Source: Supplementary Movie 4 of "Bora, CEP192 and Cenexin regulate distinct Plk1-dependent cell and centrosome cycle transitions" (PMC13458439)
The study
The authors work with human hTERT-RPE1 cells and ask how three proteins that help activate the kinase Plk1 (cytoplasmic Bora and the centrosomal proteins Cep192 and Cenexin) contribute to Plk1's behaviour and functions in the cell and centrosome cycles.

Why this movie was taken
It is one of a set of FRAP (fluorescence recovery after photobleaching) recordings made under different siRNA treatments. Here Cep192 and Cenexin are depleted together. Plk1 is tagged with EGFP at its endogenous locus (green, the only channel), so brightness reports the amount of Plk1. Cells with two separate centrosomal foci were chosen as G2 cells. A 2 µm × 2 µm square around the centrosomes was bleached at full 488 nm laser power; images before and after bleaching were taken at 1% power on a point-scanning confocal. The text does not say which frame contains the bleach, or whether one or both foci were bleached in this cell. Single panel, one image every 5 s, printed clock 00:00 to 03:10 (min:s). Scale bar 5 µm.

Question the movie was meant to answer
When Cep192 and Cenexin are both depleted, what happens over time to the Plk1-EGFP signal at a bleached centrosome?

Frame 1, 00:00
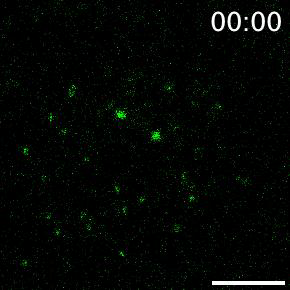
This human RPE1 cell, chosen as G2, carries its Plk1 on two centrosomes, the microtubule-organizing centres that mature and separate before mitosis. Plk1 docks through its polo-box domain onto phosphorylated partners and drives the recruitment of pericentriolar material. From other work, Bora presents Plk1 to Aurora A for activating phosphorylation in the cytoplasm, Cep192 scaffolds Aurora A and Plk1 at the centrosome, and Cenexin, a protein of the mother centriole's appendages, also binds Plk1.

With Cep192 and Cenexin targeted by siRNA, both centrosomes still hold concentrated Plk1-EGFP, as two similarly bright foci nearly 3 µm apart. Either other docking sites retain the kinase or some of the targeted proteins remain; without a control here, I cannot say whether its level is reduced. The dimmer puncta, scattered over an area about the size of a nucleus, are probably kinetochores, where Plk1 is known to load in G2.

Neither centrosome looks bleached, so this is most likely the pre-bleach state. Bleaching will destroy EGFP fluorescence while ideally leaving Plk1 in place, so any return of signal requires unbleached Plk1 to arrive and bind. Its speed will report exchange, and its extent the mobile fraction. A single frame cannot distinguish stable binding from rapid turnover.

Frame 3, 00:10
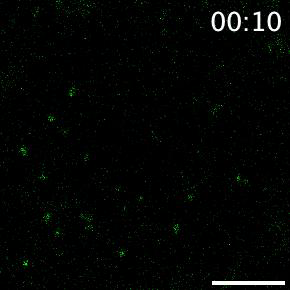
The bleach laser has struck both centrosomes, so the exchange measurement starts now. Both still held bright Plk1-EGFP at 00:05, and by 00:10 one has vanished into background and the other keeps only a few faint pixels. Loss at both sites within 5 s, while distant puncta persist in focus, fits photodestruction of EGFP rather than release of Plk1 or drift out of the plane. The kinase is probably still docked there, but dark.

The loss reaches well beyond the 2 µm target. The thin haze within about 4 µm falls by roughly three quarters, and presumed kinetochores about 4 to 5.5 µm away lose on average nearly half their Plk1-EGFP, while those farther off barely change. Soluble Plk1 can diffuse micrometres in seconds, so molecules crossing the beam were probably bleached too, and stray light may have hit the neighbouring puncta. The local bright pool is therefore smaller, which could lower the apparent recovery.

The faint residue could be incomplete bleaching or very early arrivals; one post-bleach frame cannot separate them. No clear recovery is visible yet.

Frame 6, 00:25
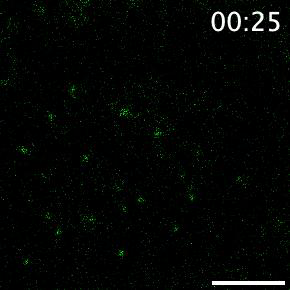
Unbleached Plk1 is already repopulating both centrosomes, so at least part of the centrosomal kinase turns over within seconds despite the double siRNA. By 00:15 Plk1-EGFP is again concentrated at both sites, still nearly 3 µm apart, and through 00:25 the foci stay at about 30% of their starting signal without a clear further rise. Their peaks are now little brighter than the surrounding puncta, whereas before bleaching they clearly outshone them, so recovery is partial so far.

Probably, dark Plk1 molecules leave their phosphorylated docking partners and bright ones from the cytoplasm take the vacated sites. Diffusion alone would refill the haze but not rebuild compact foci. Return from a reversible EGFP dark state could add to the fast first step, whereas a focus shift is unlikely because neighbouring puncta stay in place.

The haze near the centrosomes also returns, consistent with soluble Plk1 mixing back in. The presumed kinetochores do not regain their starting level: as a group they hold about 70%, and distant ones that were nearly unchanged at 00:10 now look dimmer too. Dark soluble Plk1 exchanging into them would explain this, so some loss of bright pool is likely. Whether the centrosomes' larger deficit also reflects slower exchange or a stably bound fraction is still open.

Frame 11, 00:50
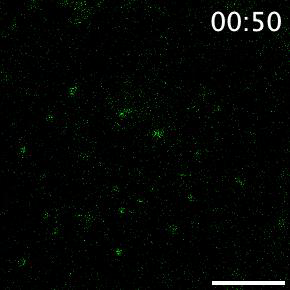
Plk1 exchange at the centrosomes has passed its fastest phase, and a modest further gain follows. Both centrosomes rise alike: from about 30% of their starting Plk1-EGFP at 00:15 to 00:25 to roughly 40% between 00:30 and 00:50. Neither lags the other consistently; at 00:50 one happens to dip while its partner holds. Both now usually stand out from the presumed kinetochore puncta but remain well below their pre-bleach level.

A quick return followed by a smaller gain could reflect two pools, Plk1 that swaps within seconds and Plk1 held longer on its docking partners. A single rapid process, half complete in roughly 5 s and then levelling off, describes the noisy rise about as well. Bright Plk1 lost to the bleach could also cap recovery. With so few photons per focus, I cannot say that the two centrosomes differ in exchange rate.

The presumed kinetochores flicker individually, but as a group they stay near 70% of their starting signal. Their Plk1 therefore neither recovers nor fades further over this interval.

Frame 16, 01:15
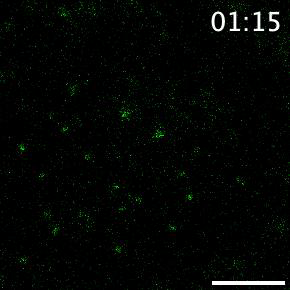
Plk1 at both centrosomes continues to exchange, but any net gain is now small. From 00:55 one centrosome is somewhat brighter on average than in the previous 25 s, while its partner shows no net rise; together they hold about 45% of their starting Plk1-EGFP. They are now usually the strongest foci in the cell. The change is no larger than the flicker, so a plateau is at least as likely as a slow rise.

Slow replacement would fit dark Plk1 gradually releasing its docking partners, with bright kinase rebinding. The retained sites therefore still concentrate Plk1 despite the double siRNA, though residual Cep192 or Cenexin could contribute.

The presumed kinetochores stay near 70% of their starting signal without further decline, so their loss dates from the bleach and imaging is probably not bleaching Plk1-EGFP enough to hide much recovery. The centrosomes keep their spacing of nearly 3 µm, giving no sign of further separation. As a pair, however, they have moved about 0.4 µm relative to the presumed kinetochores since 00:00, nearly half of it in these 25 s, which shared drift of cell or stage cannot explain.

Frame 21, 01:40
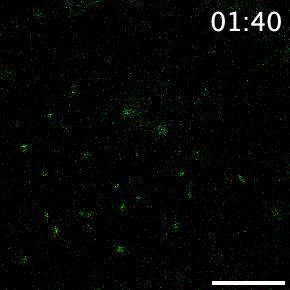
Plk1 at both centrosomes has probably reached, or come close to, a plateau, because Plk1-EGFP shows no sustained gain over these 25 s. One centrosome is strongest at 01:20 and its partner at 01:35, but both are weaker again by 01:40, within the flicker expected from so few photons. The slow rise suggested earlier has therefore not continued, which weakens the case for a distinct slowly exchanging pool.

A plateau does not mean that Plk1 has stopped moving. Bright and dark molecules may still be swapping on and off docking sites at equal rates, leaving the signal level. The shortfall from the pre-bleach level could be Plk1 held on its partners for minutes, or bright kinase lost to the bleach; this trace cannot separate them.

The two centrosomes keep their spacing of nearly 3 µm. Part of their small movement is shared with the presumed kinetochores and is probably cell or stage drift, but the pair also gains a further 0.1 µm on them, reaching about 0.5 µm since 00:00. Microtubule forces moving the pair along the nucleus, or slight nuclear rotation or tilt, could produce this.

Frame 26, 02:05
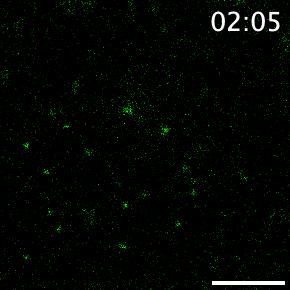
Plk1 at both centrosomes is still at its partly recovered level, about two minutes after the bleach, which strengthens the plateau reading. The second centrosome dims at 01:50 and both foci are compact and bright at 02:05, but such swings have come and gone before, so I would not call this renewed recovery. Most of the visible exchange therefore happened in the first minute. Any Plk1 still dark at these sites would have to leave much more slowly, or the bright pool that could replace it was depleted.

The dimmer puncta flicker individually, yet most keep their arrangement as they shift slightly together. That fits anchorage to chromatin and supports their identity as kinetochores, rather than freely moving particles. The centrosomes broadly follow this drift, and their spacing stays near 3 µm within the precision of these noisy foci, so separation is not evident.

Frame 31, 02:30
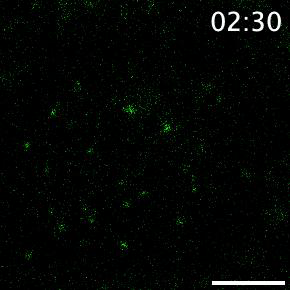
Plk1 at both centrosomes remains at its partly recovered plateau, now about 2 min 20 s after the bleach, with no sustained gain or loss. One centrosome keeps a fairly steady Plk1-EGFP focus throughout. Its partner becomes weaker and more spread out at 02:15 and 02:20, then is compact again by 02:25. Plk1 leaving and rebinding is possible, but a centrosome wobbling slightly through the thin focal plane, or plain photon noise, explains such a brief dip more simply.

The longer this level holds, the less room there is for a pool exchanging over tens of seconds. Any shortfall would then reflect Plk1 bound for minutes or loss of bright kinase to the bleach, as before. Faint haze beside the centrosomes at 02:30 could be soluble or loosely associated Plk1, but it is not consistent between frames.

The centrosomes stay nearly 3 µm apart, and the presumed kinetochores largely keep their arrangement, so this cell shows no visible step toward mitosis.

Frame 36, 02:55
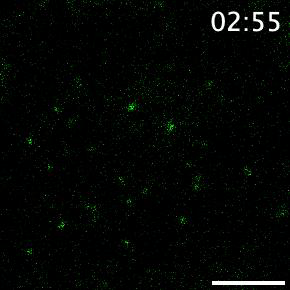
Plk1 at both centrosomes stays at its partly recovered plateau, about 2 min 45 s after the bleach. Both Plk1-EGFP foci become weaker and more diffuse at 02:45, then are compact again by 02:55. A dip shared by both centrosomes and reversed within 10 s is more simply a slight focus change or photon noise than coordinated release and rebinding of the kinase.

The presumed kinetochores offer only a rough internal check. As a group they still hold about 70% of their pre-bleach Plk1-EGFP, a loss that dates from the bleach, so a shared loss of bright kinase probably accounts for part of the centrosomes' shortfall. The centrosomes sit lower, near 40%, which leaves room for Plk1 released slowly from its docking sites. Because the kinetochores may exchange only part of their Plk1, and those nearest were dimmed at the bleach itself, the two contributions cannot be separated here.

Centrosomes and presumed kinetochores drift together by a fraction of a micrometre, and the centrosomes stay about 3 µm apart, so they are not visibly separating.

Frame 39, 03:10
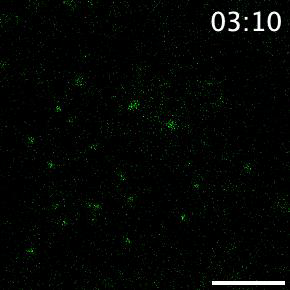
Plk1 at both centrosomes ends the recording at its partly recovered plateau, about 40% of the starting Plk1-EGFP, 3 min after the bleach. The two foci dim and brighten out of step, and both are slightly looser at 03:10 than at 02:55, within the flicker seen throughout. The presumed kinetochores change individually, some weaker and some stronger than at 02:55, but as a group they still hold about two thirds of their pre-bleach signal. Neither site therefore gains or loses much Plk1 in this last interval.

Overall, with Cep192 and Cenexin targeted together, the centrosomes regain Plk1 quickly but incompletely, mostly within the first 45 s. Remaining docking sites, or residual target protein, therefore still capture exchanging kinase. Bleach-linked loss of bright Plk1 and a slowly released fraction could both contribute to the deficit. Whether the depletion speeds or slows that exchange requires averaged curves from control and single-siRNA cells. The centrosomes remain about 3 µm apart, with no visible step toward mitosis.

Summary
Plk1 reaches centrosomes from a soluble pool and docks through its polo-box domain on phosphorylated partners, where it promotes centrosome maturation before mitosis. In this presumed G2 cell, targeted for Cep192 and Cenexin, both centrosomes still concentrated Plk1-EGFP at 00:00–00:05. By 00:10 the bleach had darkened both, probably leaving dark Plk1 in place, and had also dimmed the surrounding haze and the nearest puncta. Bright Plk1 was concentrated at both centrosomes again by 00:15, too compactly for simple refilling of the cytoplasm, so binding sites were exchanging kinase.

Both centrosomes rose alike, to about 30% of their starting signal by 00:15–00:25 and about 40% by 00:30–00:50, then fluctuated around 40–45% until 03:10 with no sustained gain. Dimmer puncta, probably kinetochores, kept Plk1 but dropped as a group to about 70% after the bleach and stayed there. The remaining centrosomal deficit could combine lost bright kinase with Plk1 held for minutes. The centrosomes stayed nearly 3 µm apart, with no visible step toward mitosis.

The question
Plk1-EGFP disappears from both centrosomes by 00:10, returns within about 5 s (00:15), rises modestly until roughly 00:45 and then levels off near 40% of its starting brightness. The half-time is roughly 5 s, with wide uncertainty. Plk1 therefore still binds and exchanges at centrosomes after the double siRNA treatment, but recovery is incomplete.

The movie answers the question partly. Frames 00:00–00:15 show loss and fast return, 00:25–00:50 the small later gain, and 01:15–03:10 the plateau. EGFP dark-state return may contribute to the first step. In the companion recordings, the one control cell regains about 80%, and the single-siRNA cells about 70–75%, with similar half-times near 5 s. This suggests that double depletion lowers the recovered fraction rather than the speed of the fast phase. One cell per treatment cannot establish that, slight saturation before the bleach may flatter the control, and knockdown is not shown.

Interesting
First, the centrosome pair shifts about half a micrometre relative to the presumed kinetochores, mostly by 01:40, while keeping its spacing. Microtubule motors could be moving the pair along the nucleus, though nuclear rotation or tilt could mimic this. Confidence is high in the relative shift and low in its cause; 3D tracking with a nuclear-envelope marker and dynein inhibition would test it.

Second, the presumed kinetochores retain Plk1 despite the siRNA, as expected if they use their own docking sites: other work finds that Plk1 primes its binding to the centromere protein PBIP1 in G2 [PMC2263035]. Their drop at the bleach is also seen in the companion cells. Nearby kinetochores in the control cell fall to about a third to a half while its centrosomes recover well, so bleach spread alone may not explain the low centrosomal recovery here. Confidence is moderate in persistence but low in independence from Cep192 or Cenexin. CENP-C co-labelling, knockdown measurement and kinetochore FRAP against controls would test it.

Third, the two centrosomes recover to similar levels, although Cenexin marks the oldest centriole from G2 through mitosis [PMC8061701]. Docking after Cenexin depletion may not depend on centriole age. Confidence is low; an appendage marker and paired FRAP curves across many cells would test it.

